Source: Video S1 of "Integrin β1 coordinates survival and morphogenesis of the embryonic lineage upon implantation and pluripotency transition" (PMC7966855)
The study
The authors ask what the adhesion receptor integrin β1 does in the embryonic lineage around implantation. As a model they grow mouse embryonic stem cells (mESCs) in 3D Matrigel, with or without the receptor, and also study mouse embryos.

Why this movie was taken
It is the control for the mutant movie. The cells are Itgβ1 fl/fl (floxed but unrecombined, so wild-type for integrin β1) and stably express E-cadherin-GFP (green), which reports the cell-cell adhesion protein E-cadherin. They were seeded in Matrigel in N2B27 without 2iLIF (differentiating conditions). Left: GFP alone; right: GFP over a transmitted-light view. Confocal imaging with a 63x oil objective began 24 h after seeding, one frame every 10 min, z-resolution 1 μm. No clock or scale bar is visible in the frames supplied.

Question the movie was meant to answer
Where is E-cadherin in control cells, and how do the cells and their outer surfaces behave over time?

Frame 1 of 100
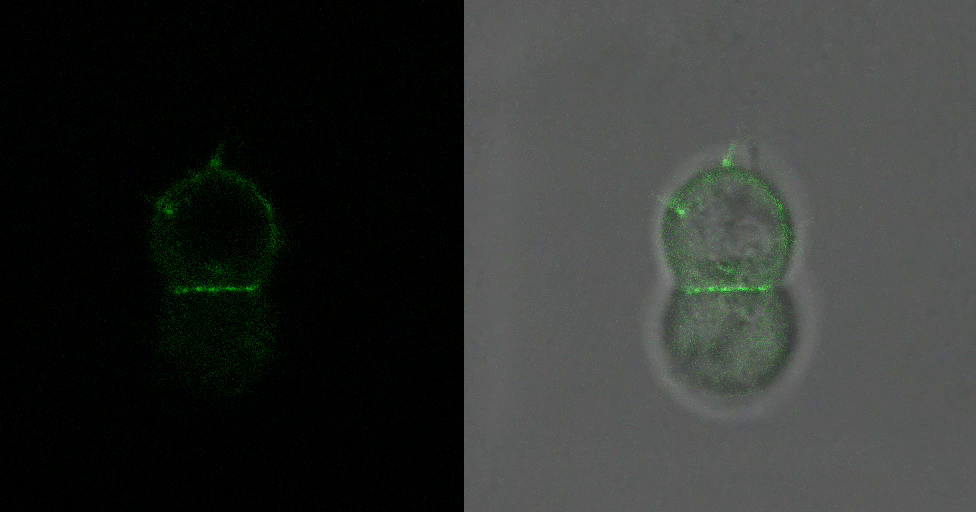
Two embryonic stem cells, with integrin β1 intact, form a doublet held together by one flat junction. E-cadherin binds E-cadherin on the neighbouring cell and couples through catenins to actin, so the receptor gathers where membranes touch. The outer surfaces instead face Matrigel, whose laminin is a ligand for β1 integrins. In related 3D cultures, this matrix signal helps the cells orient their apical sides toward the centre, forming a rosette and later a lumen as they leave naive pluripotency, which removing 2iLIF permits here. As the control, this movie asks how cell-cell adhesion and the matrix-facing surface behave when both adhesion systems are available.

At 24 h after seeding, E-cadherin-GFP is strongest along the contact, in a beaded line that suggests clustered adhesions. The upper cell also carries weaker E-cadherin around its free cortex, with a bright spot and a thin protrusion extending into the matrix, so the receptor is enriched at the junction but not confined to it. The lower cell shows only faint, diffuse signal, perhaps because it expresses less reporter or lies partly off the focal plane. Both cells bulge outward with a deep cleft between them, so cortical tension probably still limits contact spreading. No lumen is visible.

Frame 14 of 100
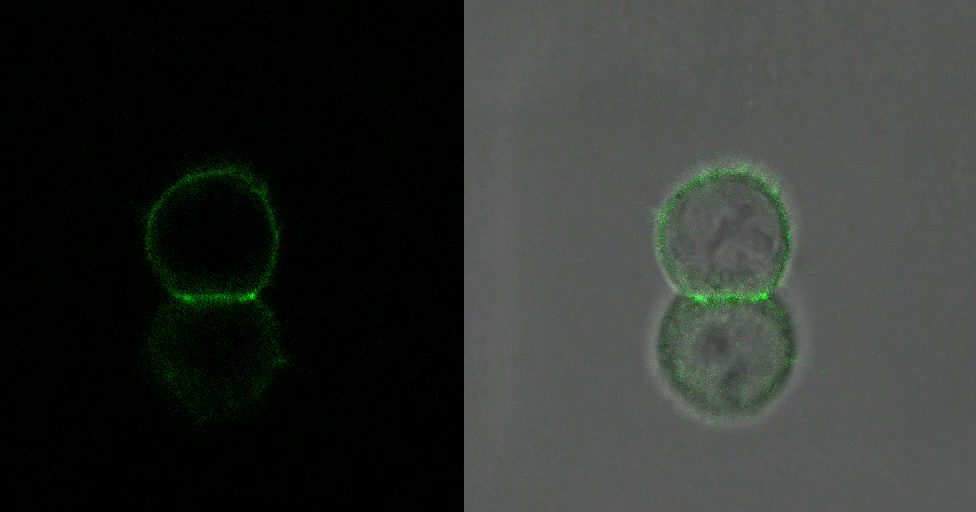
The doublet stays joined for about two hours, but its cells do not flatten further against each other. Both remain round, and the cleft stays deep. The contact even looks slightly shorter, so cortical tension probably still balances or outweighs adhesion.

E-cadherin persists along the junction but changes pattern. It forms a fairly continuous line at first, becomes uneven, and is now brightest near the two ends. In other cell doublets, E-cadherin concentrates at the contact rim, where actomyosin pulls on it, so a similar rearrangement is plausible here. A shift in the optical section could also contribute.

The upper cell's matrix-facing surface is more dynamic. Its initial thin protrusion gives way to changing tufts of fine, E-cadherin-bearing projections, mostly on the side away from the neighbour, suggesting active actin remodelling there. E-cadherin now outlines its free cortex more evenly. A large nucleus-like region remains visible in this cell, and neither cell has divided.

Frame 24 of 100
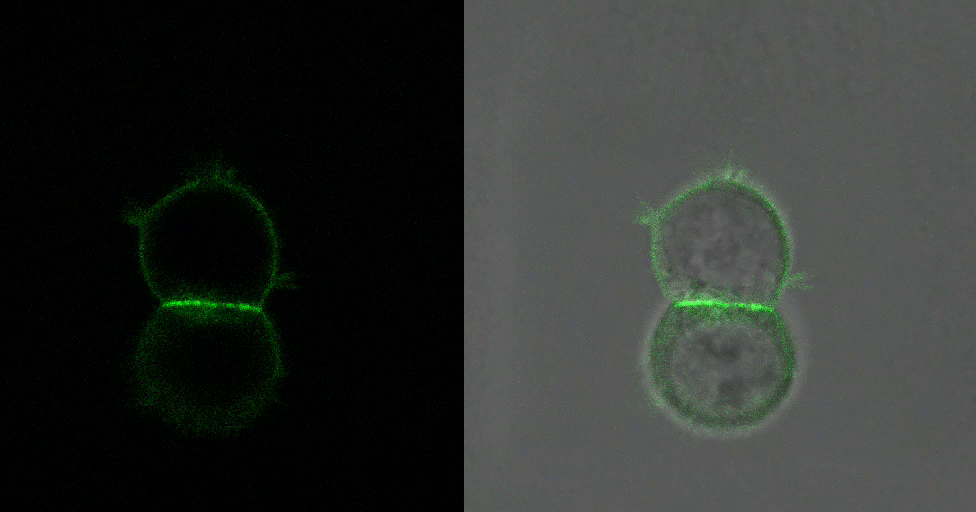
The doublet now strengthens its junction: over about 100 minutes the contact widens by roughly a tenth to a fifth, gradually and unevenly, and the cleft becomes a little shallower. Adhesion is therefore gaining on cortical tension, probably because E-cadherin clustering lowers actomyosin tension at the contact. The earlier bias of E-cadherin toward the contact ends was temporary. Its bright patches shift between frames, and it now forms a brighter, nearly continuous line. Diffuse signal beside the junction could be receptor trafficking, or a tilted contact seen partly face-on.

The upper cell's projections become concentrated in discrete tufts. One on its flank persists for over an hour, and another emerges late near the junction. The cortex looks angular at the flank tuft, as if anchored there, so the projections may grip the matrix, possibly through β1 integrin, which is not labelled. Neither cell has divided, and no lumen is visible.

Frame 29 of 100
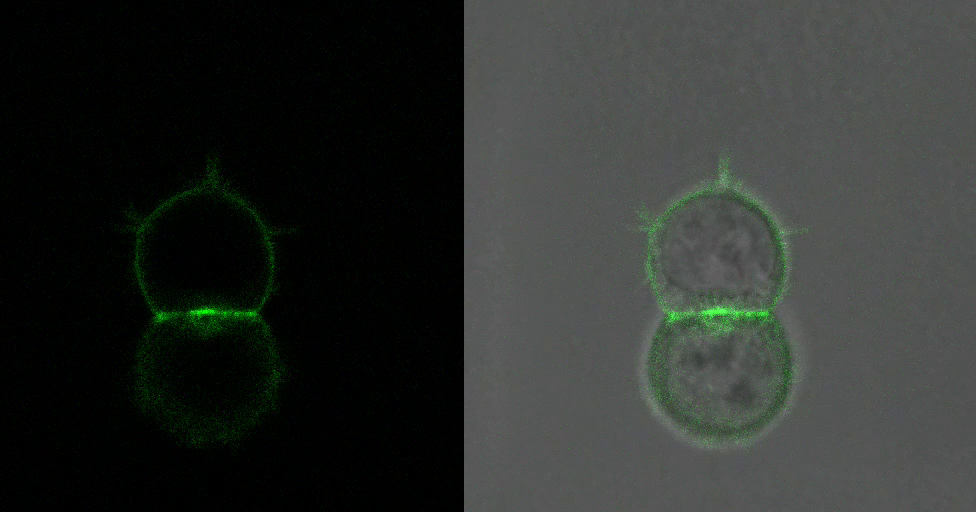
The doublet now holds the wider contact it gained with little further spreading, so adhesion and cortical tension seem to have reached a new balance. Within that stable junction, E-cadherin keeps rearranging and begins to favour the centre: a bright patch repeatedly appears near the middle of the contact, and by the end a diffuse cloud lies beside it, mainly on the lower cell's side. This could be local receptor clustering with vesicle delivery or recycling, though a tilted contact could look similar.

The upper cell's free surface turns over faster. The projection near the junction fades and disappears over about 50 minutes while another grows higher on the same flank. The tuft opposite the neighbour narrows from a brush into one longer projection, and the older flank tuft persists. The cortex rises toward these sites and straightens between them, which fits projections pulling on anchored matrix, though stiff actin bundles pushing outward could contribute. Granular cytoplasm still lies between this cell's nucleus and the junction, as it has since the start, so this asymmetry toward the neighbour is not new.

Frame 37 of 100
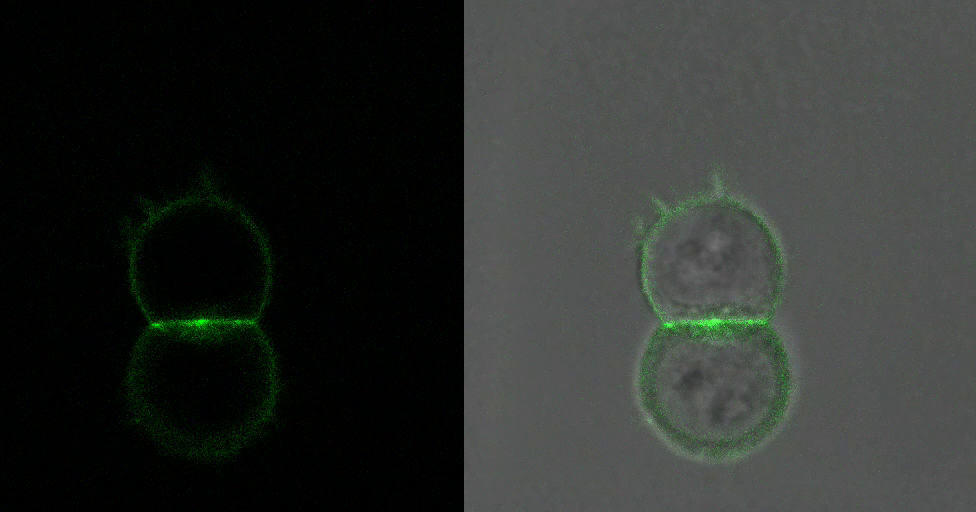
The doublet keeps its junction in balance for another 80 minutes: contact width barely changes, and neither cell divides or opens a lumen. E-cadherin still concentrates near the middle of the contact, but the bright patch shifts sideways and changes length between frames, so receptor clusters seem to move or exchange within a stable junction. The cloud beside it persists, mostly in the lower cell, and still fits either trafficking or a tilted contact.

The upper cell's surface becomes lopsided. It withdraws the thin projection on one flank almost completely within about 10 minutes, while on the opposite flank a second projection appears between the older tuft and the pole and persists. The polar projection also remains, though fainter. The cortex rounds where the projection was lost, which weakly supports the idea that projections locally hold or deform it.

The lower cell's diffuse signal forms a broad ring around its nucleus-like centre, suggesting an intracellular E-cadherin pool or a sloping, out-of-focus membrane.

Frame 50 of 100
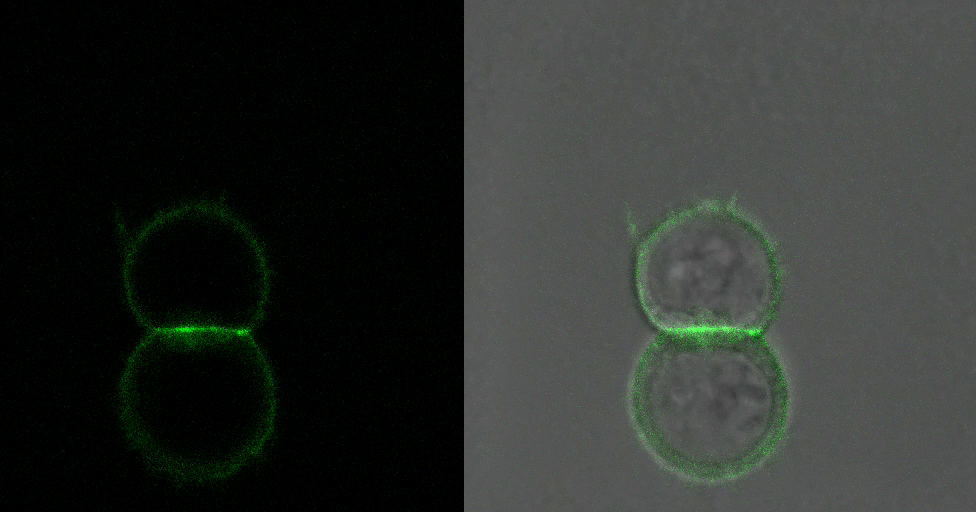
The doublet holds its junction for another two hours while its matrix-facing surfaces keep remodelling. Contact width stays about the same or shrinks slightly, so adhesion and cortical tension remain near balance. The brightest E-cadherin patch shifts from frame to frame but stays within the middle third of the contact, which fits clusters reshuffling inside a favoured central zone. In other mouse ES cell doublets in Matrigel, the polarity protein PAR-3 gathers at the middle of the contact even when division is blocked, while E-cadherin spans the whole contact (PMC9753465); this movie has no polarity marker, so a link is a guess.

The upper cell loses one of its two flank tufts within about 40 minutes. The other later lengthens into a single fine projection, while the long polar projection gives way to shorter ones nearby. The lower cell also makes short E-cadherin-bearing projections on both flanks for part of the interval, so surface protrusion is not exclusive to its neighbour.

The lower cell gradually becomes taller in section, perhaps through growth, rounding or a changing section. The upper cell's cortical E-cadherin also becomes a broader, fuzzier band, favouring a shifted focal plane or sloping membrane over intracellular accumulation. Neither cell divides or forms a lumen.

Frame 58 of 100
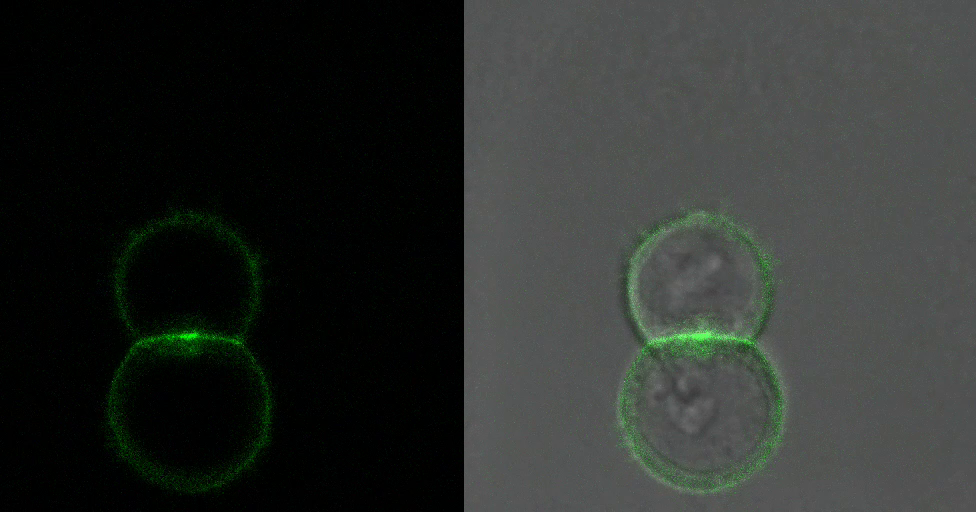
The doublet's force balance becomes less even late in this interval. The junction stays nearly flat for most of it, then arches into the upper cell over the last 20 to 30 minutes while widening slightly. A contact curves toward the side with lower pressure, so the lower cell, now slightly broader and rounder in section, probably pushes harder, perhaps through a tenser cortex or swelling. Early mitotic rounding is one possibility, since its internal texture has become coarser, but I see no definite condensed chromosomes and its nucleus still excludes E-cadherin. A changed section could also contribute.

E-cadherin spans the contact but stays most concentrated in a short central patch, with diffuse signal on both sides. It has now favoured the middle of the contact for more than five hours, so the centre is a lasting zone of enrichment even though individual clusters move within it.

The upper cell keeps its long flank projection for about 50 minutes, then loses it within about 20; its polar projection also fades. The lower cell's flank projection is brief. Withdrawal, detachment or a focal shift could explain the smoother outline.

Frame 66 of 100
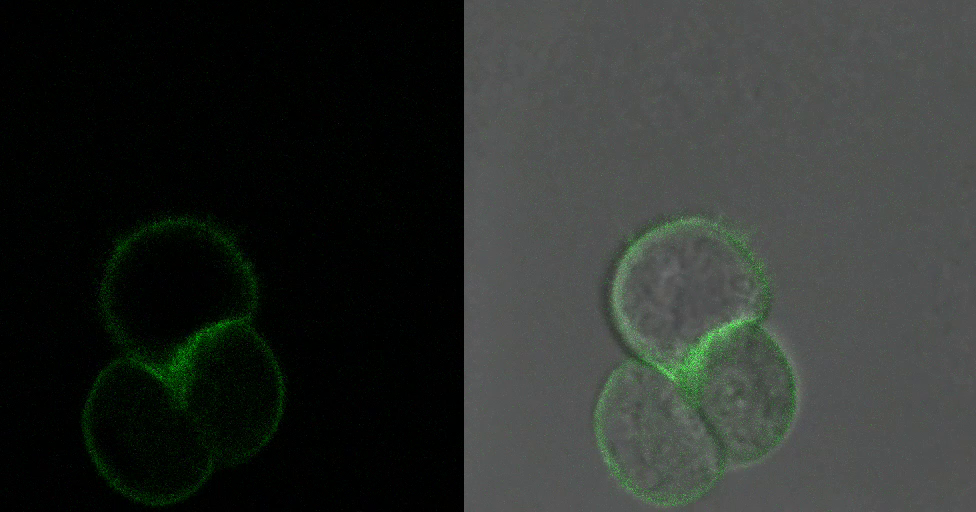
The lower cell divides, supporting the earlier suspicion of mitotic rounding. Its nuclear region gives way to granular cytoplasm with faint E-cadherin signal throughout, as expected if nuclear envelope breakdown lets intracellular receptor spread through the former nuclear space. The radial texture that follows probably reflects spindle microtubules arranging organelles, and the dark central material just before division may be chromosomes. Two daughters appear within 10 minutes, about an hour after the nuclear region starts to disappear.

The junction with the upper cell survives mitosis, arched into that cell and lined with E-cadherin. The daughters separate side by side along it, so both inherit contact with their neighbour. In other epithelial cells, E-cadherin contacts help orient the spindle; that may apply here.

E-cadherin now concentrates where the three cells meet, while most of the new daughter-daughter interface has little, so that adhesion is probably still immature. The upper cell bulges into the cleft between them and keeps short surface projections. No lumen is visible.

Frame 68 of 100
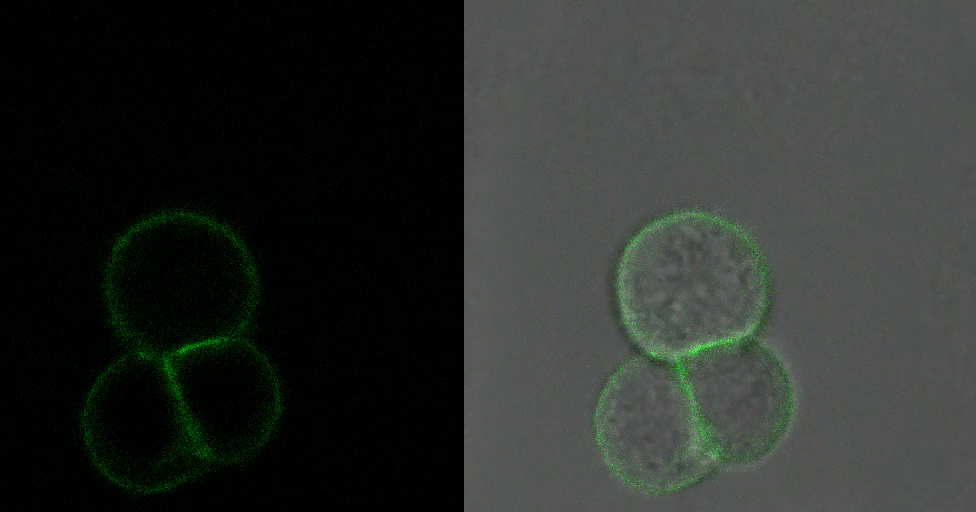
The two daughters build an adhesive junction between themselves within about 20 minutes of separating. E-cadherin lines the upper part of their interface first, then nearly its full length, and the daughters press into a straighter contact. This supports the earlier view that the junction was immature. Receptor probably arrives by lateral diffusion, clustering and new delivery; the diffuse signal at the outer end could be trafficking near the midbody or tilted membrane. Their interiors lose diffuse E-cadherin signal and look smoother centrally, as expected if nuclei are reforming and excluding the receptor.

The upper cell now enters mitosis. The nuclear region that had excluded E-cadherin fills with diffuse signal within about 10 minutes, and granular texture spreads through its interior, just as its neighbour did when its nuclear envelope broke down. It withdraws its bulge from the cleft and rounds up, and it loses most of its surface projections at the same step, which fits the actin cortex being reorganised for division. It keeps a bright, flatter contact with one daughter, while its contact with the other shortens, so force is being redistributed around the three-cell meeting point.

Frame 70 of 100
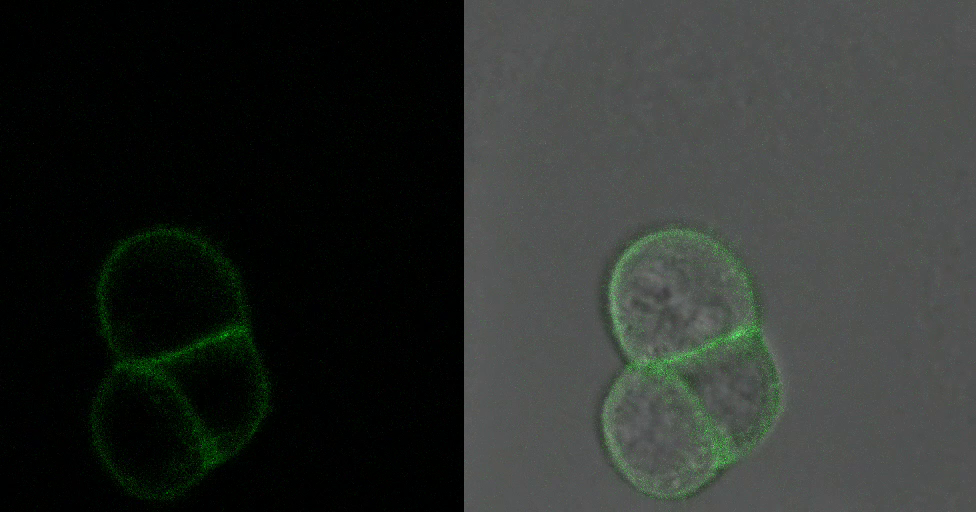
The three cells become more compact within 20 minutes as the upper cell, although in mitosis, spreads over its neighbours and reverses its earlier rounding. Its contact with the daughters widens by roughly a third, mainly along the daughter it already adhered to most, and straightens as the cleft on that side becomes shallower. E-cadherin briefly brightens at the other daughter's contact edge, then forms a more continuous line along the main contact, as expected if new receptor bonds and lower contact tension let membranes zip together.

The less-attached daughter stays rounder and bows the sister junction into its wedge-shaped sibling, perhaps because its cortex is tenser. E-cadherin there becomes broader and more diffuse, which fits a tilted interface or receptor trafficking.

The upper cell's interior stays filled with diffuse E-cadherin, so its nuclear envelope is still down. It shows dark streaks at its centre, then an off-centre dark mass with radiating texture, resembling its neighbour before division; these may be chromosomes and a spindle. It has not divided, and no lumen is visible.

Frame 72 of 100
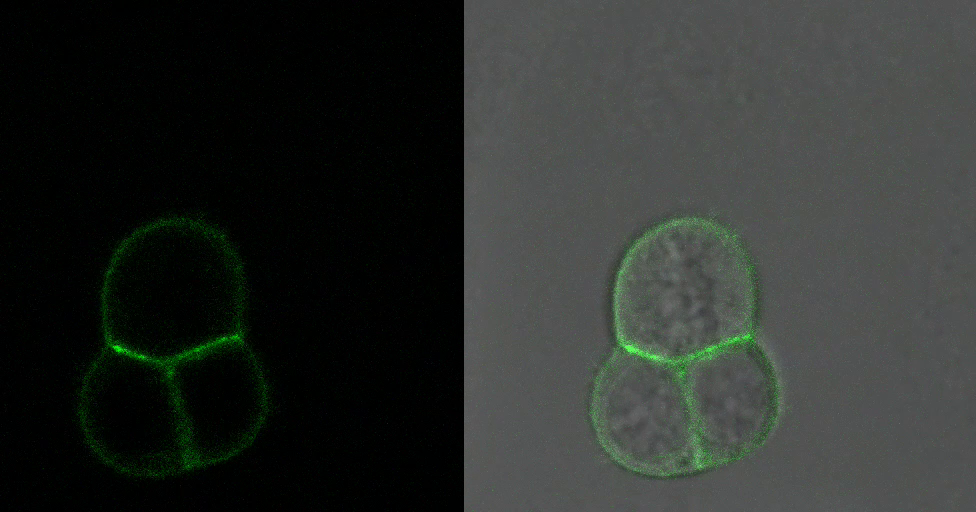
The three cells settle into a more symmetrical arrangement, mostly within the first 10 minutes. The less-attached daughter swings up against the upper cell and gains a longer contact, while the other daughter's share shrinks. The upper cell's total contact hardly changes, so adhesion is redistributed rather than simply expanded. The sister junction straightens, and the upper cell's base becomes a shallow V pointing into the pair below, as expected when tensions on three interfaces approach balance. Rotation of the cluster relative to the optical section may exaggerate this.

E-cadherin sharpens along both contacts with the upper cell, brightest at the outer edge of the newly extended one, probably through receptor clustering there. The sister junction stays weaker and more diffuse, so it has not caught up.

The upper cell remains in mitosis, since diffuse E-cadherin still fills the space its nucleus used to exclude. Its off-centre dark mass is replaced by granular texture in a central column running toward the contact, which could be a chromosome plate seen edge-on or organelles around a turning spindle. It has not divided, and no lumen is visible.

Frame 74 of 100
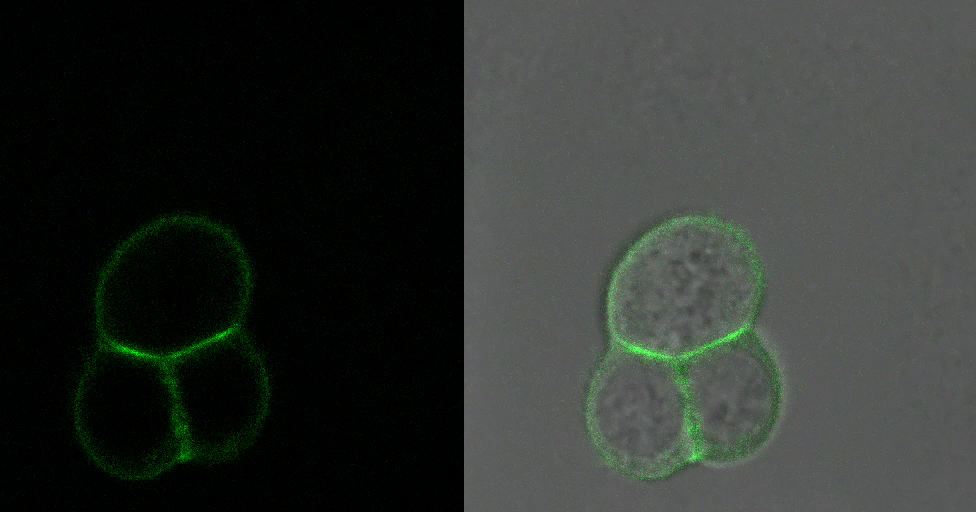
The upper cell changes shape while its adhesive base stays in place, which suggests active forces in its free cortex rather than loss of grip. It broadens and flattens within the first 10 minutes, then becomes obliquely elongated, while its V-shaped contact with both daughters hardly changes in width. Its central granular column disperses: a short dark diagonal streak appears briefly, then scattered dark granules. Spindle movement and mitotic cortical remodelling could do this, but so could rolling relative to the optical section. There is still no clear nucleus, aligned chromosome plate or furrow.

E-cadherin shifts from the outer edge of one daughter's contact toward its middle, so the earlier edge enrichment was temporary. The sister junction becomes broader and brighter, especially at its matrix-facing end, probably through continued receptor accumulation, although a tilted interface would also widen it. A shallow notch opens there as the daughters round outward, so cortical tension still limits their spreading. No lumen is visible.

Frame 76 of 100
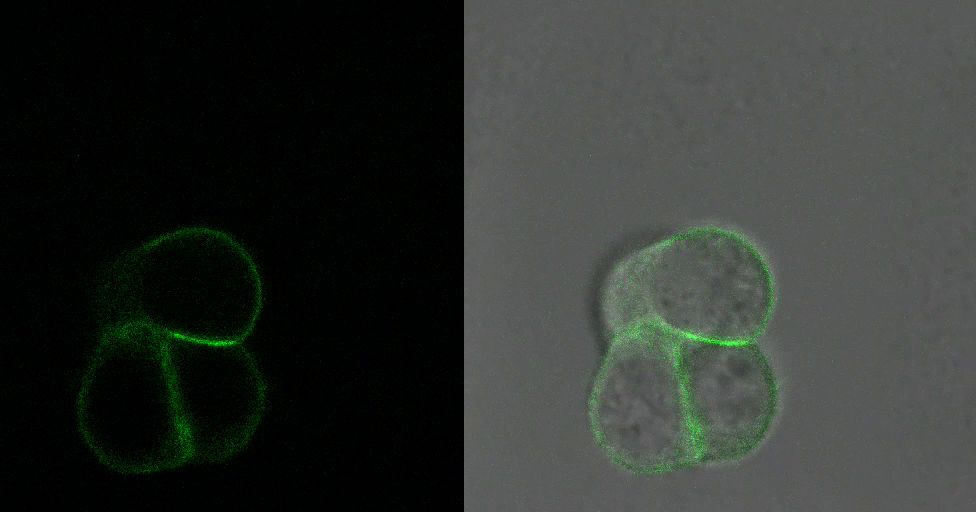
The upper cell, in mitosis for about 80 minutes, now appears to split. It first rounds up while a coarse granular band crosses it diagonally, possibly a chromosome plate with organelles cleared to either side. Ten minutes later it is a smaller, sharply outlined body beside a blurred lobe with diffuse E-cadherin signal. The two lie roughly across the band, as expected for daughters separating perpendicular to a plate. No furrow or E-cadherin-lined interface separates them yet, so a single tilted cell remains possible; the lobe is probably partly out of focus.

Adhesion again persists through the change. E-cadherin becomes a thin, bright line where the sharp body meets one of the older daughters. Under the lobe, the other older daughter rises into a dome and its contact turns broad and faint, probably because the membrane is sloping rather than because receptor is lost. The older sister junction lengthens toward the upper cell and becomes straighter and more continuous, which fits maturing adhesion. No lumen is visible.

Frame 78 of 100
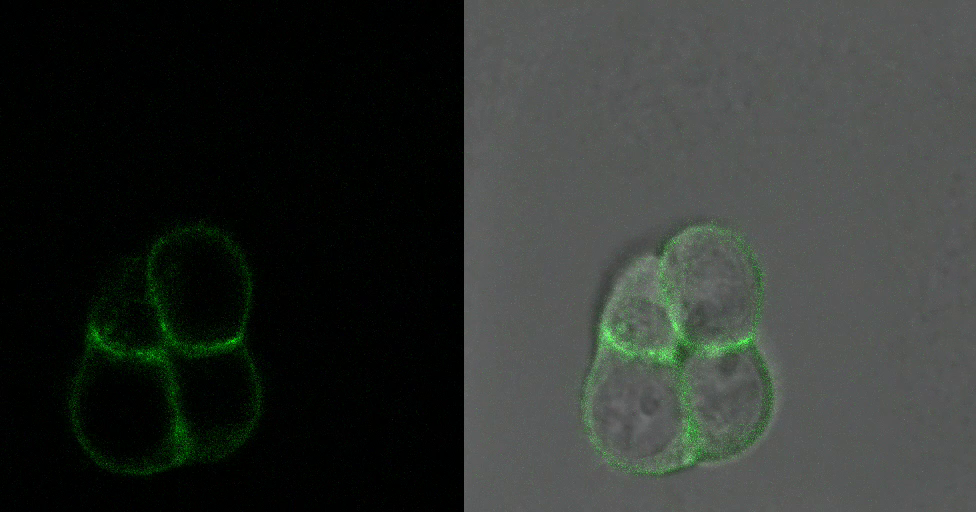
The upper cell has divided, confirming the earlier reading: an E-cadherin-lined boundary now separates its two daughters, making a four-cell cluster. At first one daughter is a sharp round body with a curved dark band inside, perhaps chromatin still condensed, while its partner shows patchy E-cadherin and no clear outline. Ten minutes later the partner is a distinct smaller wedge with a round, nucleus-like region and a few E-cadherin puncta, possibly vesicles. It may only look smaller because the section cuts it off-centre.

The new daughters sit side by side, each on one older daughter, because this division, like the first, split the cell along the shared contact. E-cadherin forms bright bands across both upper-lower contacts, so adhesion is quickly redistributed to both newborn cells. In the older pair, a nucleolus-like body is clear in one cell, which fits interphase.

The four cells converge on a small dark spot with little E-cadherin. It could be an unsealed corner or the centre of an early rosette; it is not yet evidence of a lumen.

